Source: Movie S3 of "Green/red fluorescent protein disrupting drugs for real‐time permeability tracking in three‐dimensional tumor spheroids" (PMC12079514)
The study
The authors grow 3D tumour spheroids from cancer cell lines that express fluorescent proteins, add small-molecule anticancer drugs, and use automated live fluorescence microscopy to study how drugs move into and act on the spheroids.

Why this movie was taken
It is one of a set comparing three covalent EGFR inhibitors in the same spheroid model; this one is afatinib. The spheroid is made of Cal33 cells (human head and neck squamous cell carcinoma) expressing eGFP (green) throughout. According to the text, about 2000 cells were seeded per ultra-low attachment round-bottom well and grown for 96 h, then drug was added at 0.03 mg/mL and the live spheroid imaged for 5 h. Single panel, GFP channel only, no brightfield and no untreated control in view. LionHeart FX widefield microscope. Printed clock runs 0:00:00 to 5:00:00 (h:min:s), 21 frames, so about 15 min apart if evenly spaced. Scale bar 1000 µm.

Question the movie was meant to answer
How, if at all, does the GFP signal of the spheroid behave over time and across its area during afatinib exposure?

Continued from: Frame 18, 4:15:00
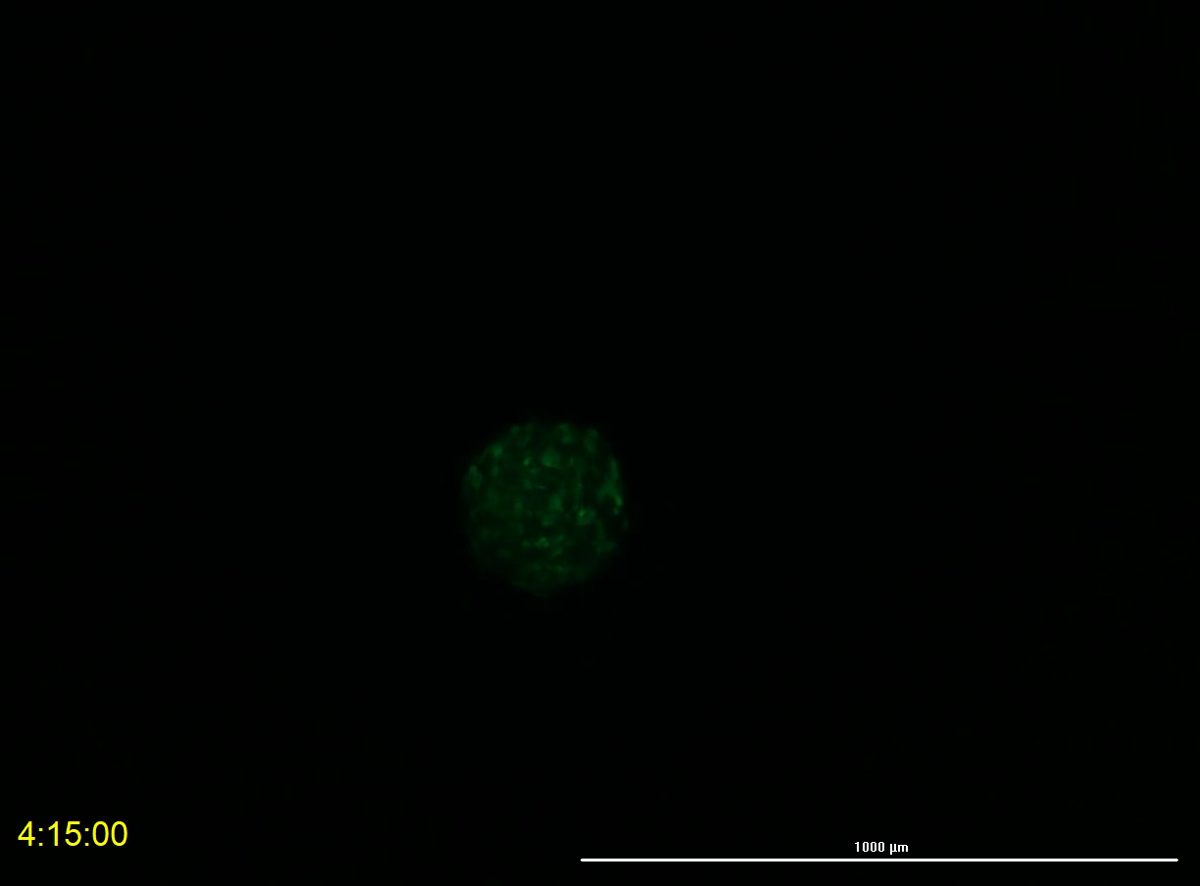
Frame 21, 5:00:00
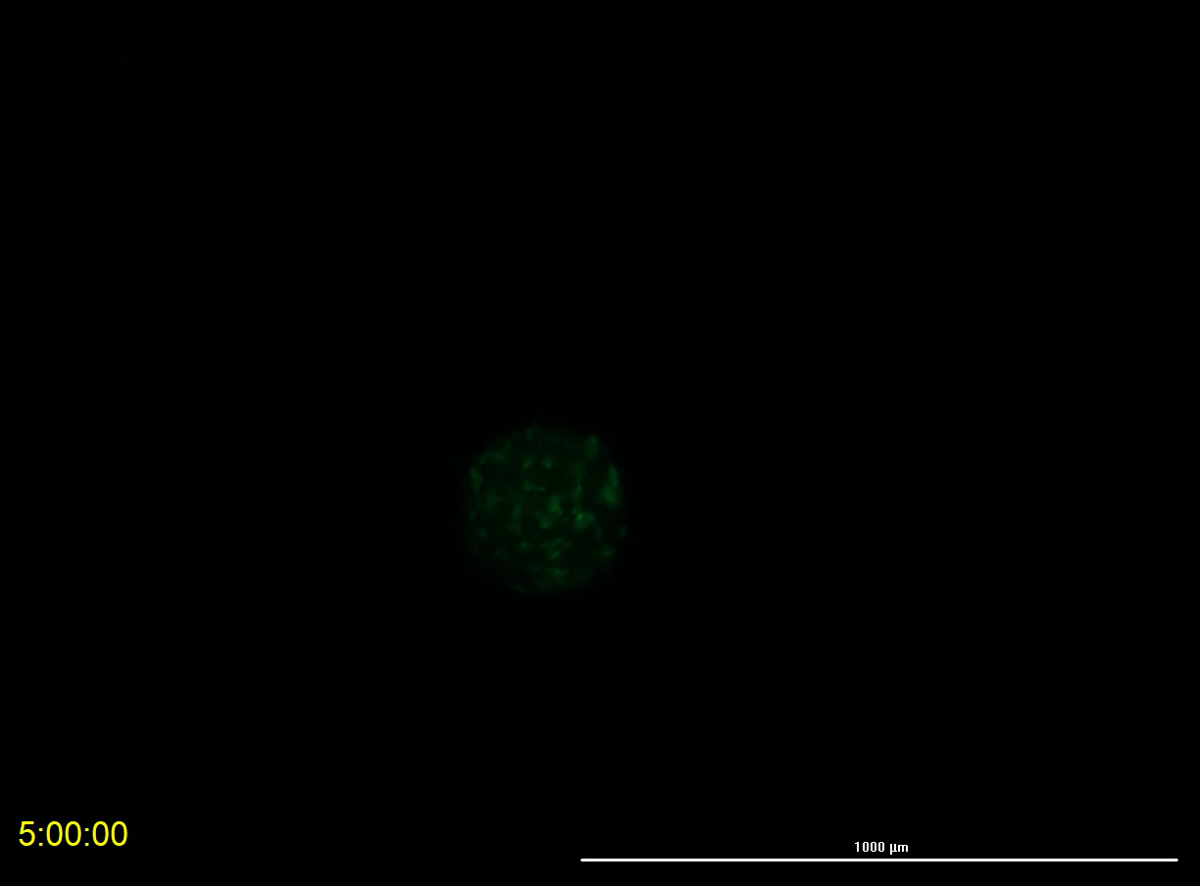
By 5 h, the spheroid is a dim but intact body in which a few cells still hold much of the remaining eGFP; the total is about a tenth of its early level. The diffuse glow between bright cells keeps sinking, especially along the lower left flank, so dark patches now separate the survivors. The lower-middle cluster fades sharply at 4:30 and 4:45, and the large bright cell in the upper middle shrinks to small remnants by 5:00. The cell right of centre and the upper part of the bright rim group barely dim, though the group's lower tip goes dark by 4:30.

A faint bulge at the bottom of the lit outline flattens by 4:30, as cells there lose signal. The lit area looks smaller, about 280 µm, but in transmitted light the body is still about 293 µm across with cells clinging to its margin: the outline seen in eGFP retreats because edge cells go dark, not because the spheroid shrinks much.

Loss is body-wide and staggered between cells, with no inward front. This fits leaking membranes or acidifying cytosol while adhesions hold. Bleaching is probably minor, since the osimertinib spheroid still keeps about half of its central signal at 5 h, provided exposures matched. Whether afatinib caused the loss, and through EGFR or off-target injury, needs an untreated control and a death marker.

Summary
Cal33 carcinoma cells form a cohesive spheroid whose eGFP stays bright only while cells retain folded protein at a suitable pH. Afatinib covalently blocks EGFR-family kinases, but at roughly 60 µM it may also injure cells off target; the reporter cannot separate these effects.

At 0:00 the spheroid is bright throughout. By 0:15 it widens and its signal spreads from middle to rim with little total loss, as happens in the companion neratinib and osimertinib spheroids too. It then stays bright and compact, keeping about 90% of its signal at 1:30. Signal falls from about 1:45, is about half at 2:45, 40% at 3:00 and a tenth at 5:00. Individual cells stand out from a dimming background, and most of the long-lasting bright cells then fade one by one, leaving a few survivors. While the loss is fastest the body widens by about 5%, from 282 to 297 µm in transmitted light, and it is still about 293 µm at 5:00. Leaking membranes with some cell swelling, adhesions still holding, would explain this; acidifying cytosol could contribute. Neither was measured.

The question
EGFP stays fairly high until about 1:30, then falls to about a tenth by 5:00. Middle and rim fall together (0.39 and 0.42 of their 1:30 level at 3:00), patchily from cell to cell, with the lower left flank dimming most late on. Compare 0:15, 1:30, 3:00 and 5:00.

The movie answers the descriptive question clearly for time course and visible area, but only partly for depth. Widefield light sums through the body, yet the neratinib spheroid, imaged the same way, shows an obvious rim-first front: its rim is down by half at 0:45–1:00 while its centre is nearly unchanged. A front that strong did not occur here. The movie does not show that afatinib caused the loss, because there is no untreated control. Bleaching is probably minor: the osimertinib spheroid keeps about half of its central signal, if exposures matched.

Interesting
Delayed, accelerating loss: little lasting change to 1:30, then 20–23% lost every 15 minutes between 2:30 and 3:30. Cells may pass a threshold of drug accumulation or energy failure. Confidence is high in the fall, low in the cause. Test with a dose series, vehicle controls under matched illumination, and ATP and membrane-entry dyes.

Body-wide but staggered single-cell loss: neighbours differ, some fade slowly and then drop within 15 minutes, and the cell right of centre barely dims from 4:15 to 5:00. With no front, drug may spread through the spheroid faster than it kills, so each cell's own tolerance sets the timing. In other carcinoma cells GFP is lost with membrane damage but kept through earlier apoptosis (PMC6100089). Confidence is high in the difference, moderate that it is physiological, since rotation and focus interfere. Track cells confocally with propidium iodide and a pH sensor; measure eGFP in the medium.

Structure outlasting fluorescence: the body swells slightly rather than shrinking while signal collapses, and transmitted light shows it unbroken where eGFP shows gaps. One refractile body at the lower margin enlarges and vanishes by 4:15, perhaps a burst bleb. Junctions and matrix may hold dying cells together, or the dark cells may still be alive. Confidence is high that the body persists, low about viability. Test with death dyes, E-cadherin staining, gentle shear, and regrowth after washout.

